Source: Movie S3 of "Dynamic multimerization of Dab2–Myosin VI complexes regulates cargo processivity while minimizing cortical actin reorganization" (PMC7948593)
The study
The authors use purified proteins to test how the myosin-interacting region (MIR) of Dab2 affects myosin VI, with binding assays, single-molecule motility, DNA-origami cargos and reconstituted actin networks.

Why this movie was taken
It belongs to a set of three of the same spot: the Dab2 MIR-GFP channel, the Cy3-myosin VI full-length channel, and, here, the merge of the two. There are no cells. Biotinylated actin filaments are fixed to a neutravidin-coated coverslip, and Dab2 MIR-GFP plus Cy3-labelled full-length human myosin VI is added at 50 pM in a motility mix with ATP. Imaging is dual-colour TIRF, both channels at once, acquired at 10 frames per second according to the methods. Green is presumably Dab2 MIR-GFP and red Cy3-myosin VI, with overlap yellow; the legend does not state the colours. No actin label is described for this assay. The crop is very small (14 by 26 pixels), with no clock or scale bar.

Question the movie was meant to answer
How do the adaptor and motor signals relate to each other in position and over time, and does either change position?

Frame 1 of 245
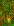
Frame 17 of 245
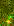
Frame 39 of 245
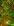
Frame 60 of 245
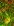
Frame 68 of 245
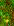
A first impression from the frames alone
One Dab2 MIR–myosin VI complex persists for about 21 s at 50 pM and makes a long one-way run. Seen: Dab2 MIR-GFP and Cy3-myosin VI overlap or adjoin from frame 1 until about frame 216 and advance together, nearly straight, by more than five spot widths. Known from other work: full-length myosin VI is mostly a folded monomer, and Dab2 is reported to bind it weakly and also to pair two motors. Inference: a pair this long-lived at 50 pM is surprising for a weak equilibrium partner. Binding to actin, or to two motors at once, may lock the adaptor in place. Continuous exchange is unlikely because replacements are scarce at 50 pM.

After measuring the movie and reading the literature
Adaptor and motor co-travel despite weak binding
In one published spot, a cargo adaptor and the actin motor myosin VI stay together for about 215 frames, far longer than the roughly one second the same paper measured for their bond, but the run is already plotted in the paper's Figure S1 and several copies of each protein in the spot would explain it.

What could not be tested comes first: no movie in this set has a non-binding MIR or motor alone, copy number cannot be counted, and the evidence is one event (1 of 1 long moving spot).

Myosin VI walks far only when two motors are coupled, and Dab2's short myosin-interacting region (MIR) is thought to couple them. The paper says this link is weak and brief: Kd 184 nM, mean bound time 0.91 s. The reader noticed that one adaptor-motor spot stays two-coloured through a long run.

That is real. The separate GFP and Cy3 movies each show the trace. Tracked independently, the colours stay about one pixel apart for 216 frames and exceed a displaced control in at least 99% of them. Leakage is unlikely both ways: a Cy3-only signal leaves nothing in GFP, and a GFP-only spot nothing in Cy3. Three corrections follow. The spot first slips about 2 px backwards and rests until about frame 60; the one-way run is about frames 61-214. The 21 s is uncertain: Methods give 10 Hz, but the paper's kymograph time bar implies about 0.4 s per frame, or 86 s. And the end is not a clean joint loss: GFP disappears near frame 216, while Cy3, probably a second particle, lingers at the crop edge to about 224.

On either clock a lone 0.91 s bond is very unlikely to last: about 7e-8 for 15 s, and refilling from 50 pM would take over half an hour. Copy number removes most of the surprise. The paper draws a 2:2 complex beside the kymograph, reports dimer-like Cy3 intensity, and argues that 2:2 complexes run like dimers. Several weak links, or a larger cluster, would hold label longer. At 1.4-1.8 um against a mean of about 290 nm, this is probably a selected example.

Some measurements do not help. No bleaching steps were resolved. A GFP dip at frames 131-142 might be blinking or exchange, but the change-point test missed it and noise gives p=0.015 after the fact. Whether excess MIR was present is unstated. The actin-lock idea is untested; its best support is that Dab2 binds only opened myosin VI.

Figure S1 already plots this run as evidence of complex formation. In the text I read, neither the paper nor its commentary sets its length against 0.91 s. The event is published; the mismatch is a question from one spot, to be settled by MIR residence times on many moving motors with counted copies.

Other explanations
1. Larger cluster or aggregate, shown because it is clear: about 20%. For: run ~1.4-1.8 um against a mean of ~290 nm; no stepwise bleaching, GFP rises late. Against: diffraction-sized spot; Cy3 brightness (mean 83) is close to that of the transient two-colour spot when visible (32-83).
2. Exchange with excess MIR: about 13%. For: the paper quotes 2 uM MIR for motility; a GFP dip and recovery. Against: the dip is not secure (missed by change-point, post-hoc p=0.015); 2 uM MIR-GFP would be expected to swamp TIRF (established knowledge), though dark MIR could be in excess, in which case GFP should be lost rather than kept.
3. Actin-engaged, open motor holds MIR more tightly (the reader's lock): about 12%. For: Dab2 binds only opened myosin VI, so the tether assay may under-report the open state. Against: no direct test; adaptor off actin is not visible here.
4. Artefact (leakage, drift, misalignment): about 5%. Leakage is opposed in both directions by single-colour signals. Drift is opposed by a GFP-only spot that stays at y 2.7-5.0 over frames ~77-136 while the main spot moves 17.8 to 12.3; that spot is faint and wanders ~2 px, so drift of 1-2 px, including the early backward slip, is not excluded.

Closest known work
Nearest: PMC7948593 (source, opened). Same: this very run, Kd 184 nM, 0.91 s bound time, 2:2 dimerization. Differs: no residence time on moving motors. What is left as new: only the question of why this one spot outlasts the measured bond.
PMC9342898 (opened, passages): a Dab2 fragment unfolds the tail at micromolar levels; says clustered, multivalent interactions would give stable complexes able to move far. Same idea, no two-colour run in the passages read.
PMC10593786 (opened, passages): Dab2 binds only opened myosin VI; no adaptor residence during a run in the passages read.
PMC8113857 (commentary, opened): weak, fast-turnover complex supports processive transport; does not discuss this persistence.
PMC8908270 (opened, passages): same group; GIPC MIR does not make myosin VI processive, unlike Dab2.
PMC11189624 (search abstract only): melanophilin contacts myosin 5a at three sites.

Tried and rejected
Independent tracking with displaced-aperture control; lag test; change-point search (no usable bleaching steps, and it missed the GFP dip); autocorrelated-noise test of the dip (p=0.015, post hoc, not secure); centroid-fluctuation correlation (weak); cross-talk by Cy3-only and GFP-only signals (both clean); brightness of a second spot as a one-molecule ruler (too variable); drift from the GFP-only spot (faint, wanders ~2 px); count of other spots (mostly single-colour). Not possible: copy number, fixed time base, non-binding MIR, motor alone. S4-S7 are actin-remodelling assays and were not opened. My first wording, that both colours vanish together and that the dip limits leakage, was withdrawn after a check.

